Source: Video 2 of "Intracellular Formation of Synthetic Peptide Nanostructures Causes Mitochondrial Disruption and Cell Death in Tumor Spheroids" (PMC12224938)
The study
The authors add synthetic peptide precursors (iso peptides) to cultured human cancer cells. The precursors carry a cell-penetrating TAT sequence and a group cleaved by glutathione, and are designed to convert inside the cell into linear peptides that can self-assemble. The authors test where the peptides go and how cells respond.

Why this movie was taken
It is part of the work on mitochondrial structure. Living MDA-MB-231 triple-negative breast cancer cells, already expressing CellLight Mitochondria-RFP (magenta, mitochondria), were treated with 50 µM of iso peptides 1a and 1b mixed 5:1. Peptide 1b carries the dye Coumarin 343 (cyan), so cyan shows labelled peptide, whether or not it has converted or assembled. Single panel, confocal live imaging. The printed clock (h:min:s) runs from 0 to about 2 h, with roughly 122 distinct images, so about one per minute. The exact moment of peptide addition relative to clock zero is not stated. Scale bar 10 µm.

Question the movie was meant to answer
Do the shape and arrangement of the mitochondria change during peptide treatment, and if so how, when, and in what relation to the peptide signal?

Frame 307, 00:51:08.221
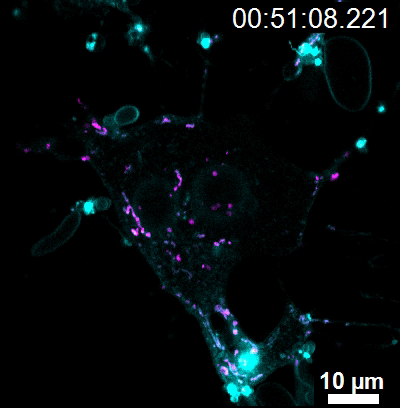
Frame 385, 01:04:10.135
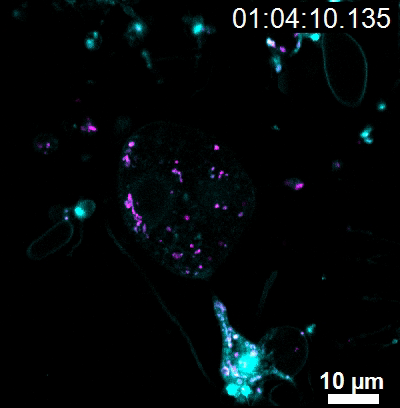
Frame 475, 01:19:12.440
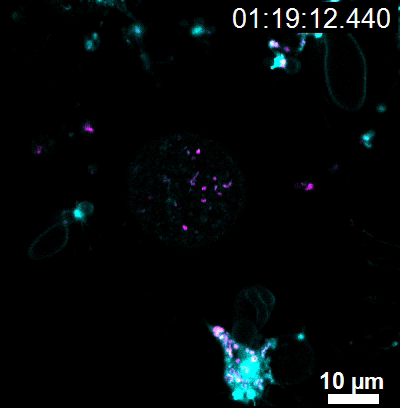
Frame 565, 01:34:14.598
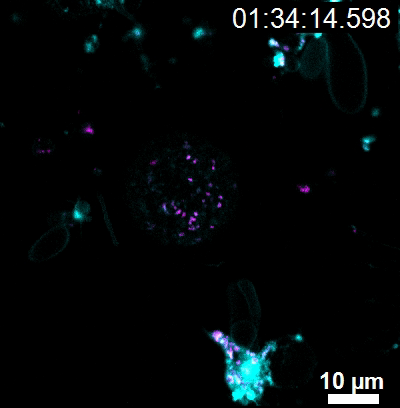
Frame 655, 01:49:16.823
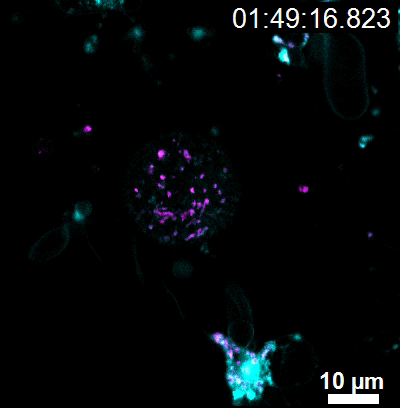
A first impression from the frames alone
The most peptide-rich part of the cell keeps RFP-bright mitochondria for about an hour after losing the nucleus. Frames: the lower fragment has far more peptide signal than the body from about 54 min on. It still holds bright Mitochondria-RFP rods and rounded clusters at 2 h, although peptide-marked mitochondria elsewhere lost RFP at lower peptide signal. Inference: total peptide does not predict RFP loss. The form of the peptide (aggregate, intact precursor or converted), local glutathione or compaction may matter more. Bleed-through from very bright peptide into the RFP channel must be excluded inside this fragment.

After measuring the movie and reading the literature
Torn-off, peptide-loaded cell piece keeps its mitochondrial marker
In one dying cancer cell, a torn-off piece with no visible nucleus and a heavy peptide load kept its red mitochondrial marker for about an hour; two of three small peptide-poor pieces held theirs similarly and the third lost most of it, so this looks more like stable protein trapped in still debris than mitochondria being spared.

As this dying cell rounds up, its lower tail stays attached, is drawn into a neck and separates at about 62-65 min. Both visible nuclear voids go with the body. The tail is far richer in labelled peptide and still contains RFP-bright rods and rounded clusters at 2 h. This is one fragment from one cell, and it is really there. Bleed-through does not make the rods: red in saturated peptide is 0-8 at the median, and the rods were visible before the peptide peaked.

What the movie cannot tell comes first. Viability, membrane potential, glutathione and the form of the peptide were not imaged in this piece, so the first reader's suggested causes are untested.

The contrast with the rest of the cell is weaker than it looks. Before separation the tail lost about 70% of its integrated red, and from 36 to 50 min its ridge signal roughly halved, as in the peptide-poor right lobe. The body also ends with 51 red peaks of similar brightness; its dip and return are hard to separate from rounding and focus.

The most useful comparison is with other detached pieces in the same movie. From 75 to 118 min the fragment keeps 0.77 of its red. A peptide-rich cluster at top right keeps 0.63. Of three peptide-poor pieces, two keep 0.82 and one keeps 0.31. So two of three match the fragment without the peptide load, and one speaks against a rule that debris always keeps RFP; it is a round vesicle that may have left focus. Peptide load neither protects nor clearly destroys the label here.

The fragment is also very still from 72 min, with 15-min self-match of 0.86-0.98 against 0.08-0.24 in the body. I first read this as possibly a gel made by peptide. The peptide-poor pieces and several peptide-poor cells in Video 3 are also still, so adhesion or death is enough.

The simplest inference is stable matrix protein left in still debris. The paper's early loss of respiration and its Annexin V and propidium iodide staining in other cells at this dose fit that, but do not test this fragment. The MitoTracker comparison in Video 3 is suggestive only, because I chose cells by colour.

Figure S26 pictures the fragment at 70 min without comment. Apoptotic footprints without nuclear DNA are known, usually poor in mitochondria. What is left as new is one mitochondria-rich, peptide-loaded example: modest, and a reminder that Mito-RFP persistence should not be read as mitochondrial health.

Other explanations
1. Peptide bleed-through. For: red and green correlate 0.26-0.49 in the fragment. Against: saturated clusters are nearly red-free at the median. About 3% for the rods; slight haze possible.
2. Focus and thickness exaggerate the contrast with the body. For: body red falls then rises and 1-min patches match at 0.58-0.77 against 0.98-0.99 in the fragment. About 70% as a contributor; it does not create the fragment's RFP.
3. Survivors of an early loss: about 70% fall in tail red before separation. About 40%, compatible with the main reading.
4. Peptide assembly gels the cytoplasm and locks mitochondria in place. For: fragment and the top-right cluster (0.91-0.95) are still; peptide-rich cells in Video 1 (0.95-0.99) and two in Video 3 (0.99) are still. Against: peptide-poor pieces are also still (0.97-0.99; 0.82-0.91; 0.58 rising to 0.98), as are peptide-poor cells in Video 3 (0.82-0.95) and round cells in Video 1 (0.67-0.94). About 10%.
5. Assembled or unconverted peptide is harmless and mitochondria stay functional. Against: in Video 3, 5 of 5 chosen peptide-bearing cells had no MitoTracker excess and 3 of 3 red cells did; but I chose cells by colour, and a cell with green 19 lost it while one with green 18 kept it, so this is weak. About 7%.
6. Fragment is a neighbour's. Against: continuous labelled tail from frame 1 to about 62 min. About 5%.

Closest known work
Nearest opened: PMC12528690 (passages). Apoptotic cells retract and leave membrane-bound, substrate-attached footprints free of nuclear DNA; on average under 20% contain organelles such as mitochondria. Same: an adherent anucleate remnant of a retracting dying cell. Left as new: one large, mitochondria-rich, peptide-loaded example followed for about 57 min with RFP retained.
PMC12224938 (source, opened): pictures the piece at 70 min, not discussed.
PMC12811659 (passages opened): isotripeptide assembly in A549 cells with rounding and mitochondrial network disruption, toxicity depending on the isomer; no fragments in the passages read.
PMC7500557 (abstract in search only): mechanics of cells enucleated on purpose.
PMC5479829 (abstract in search only): peptide assembly inside mitochondria.

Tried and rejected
Bleed-through as source of the rods: rejected. Bead-core bleed test in a check: discarded, the white clock was counted. Body total red as a loss measure: rejected, rounding and focus change it. Remnant readouts in checks had wrong coordinates or box order; corrected in a check. My first report cited only the two peptide-poor pieces that kept RFP; a check also held a third that fell (p95 75 to 11) and small peptide-rich spots at top right that fell (51 to 5; 112 to 15; 100 to 32; 227 to 112) as well as one that did not (111 to 113). Those fixed small boxes suffer from movement, so a check repeated the test with larger search boxes. The box 'hi-pep top' in a check missed its spot and is discarded. Peptide-rich means still: not kept, peptide-poor pieces and cells are still too. Ridge masks in a check include peptide-only texture. Display saturation prevents a true peptide dose curve.

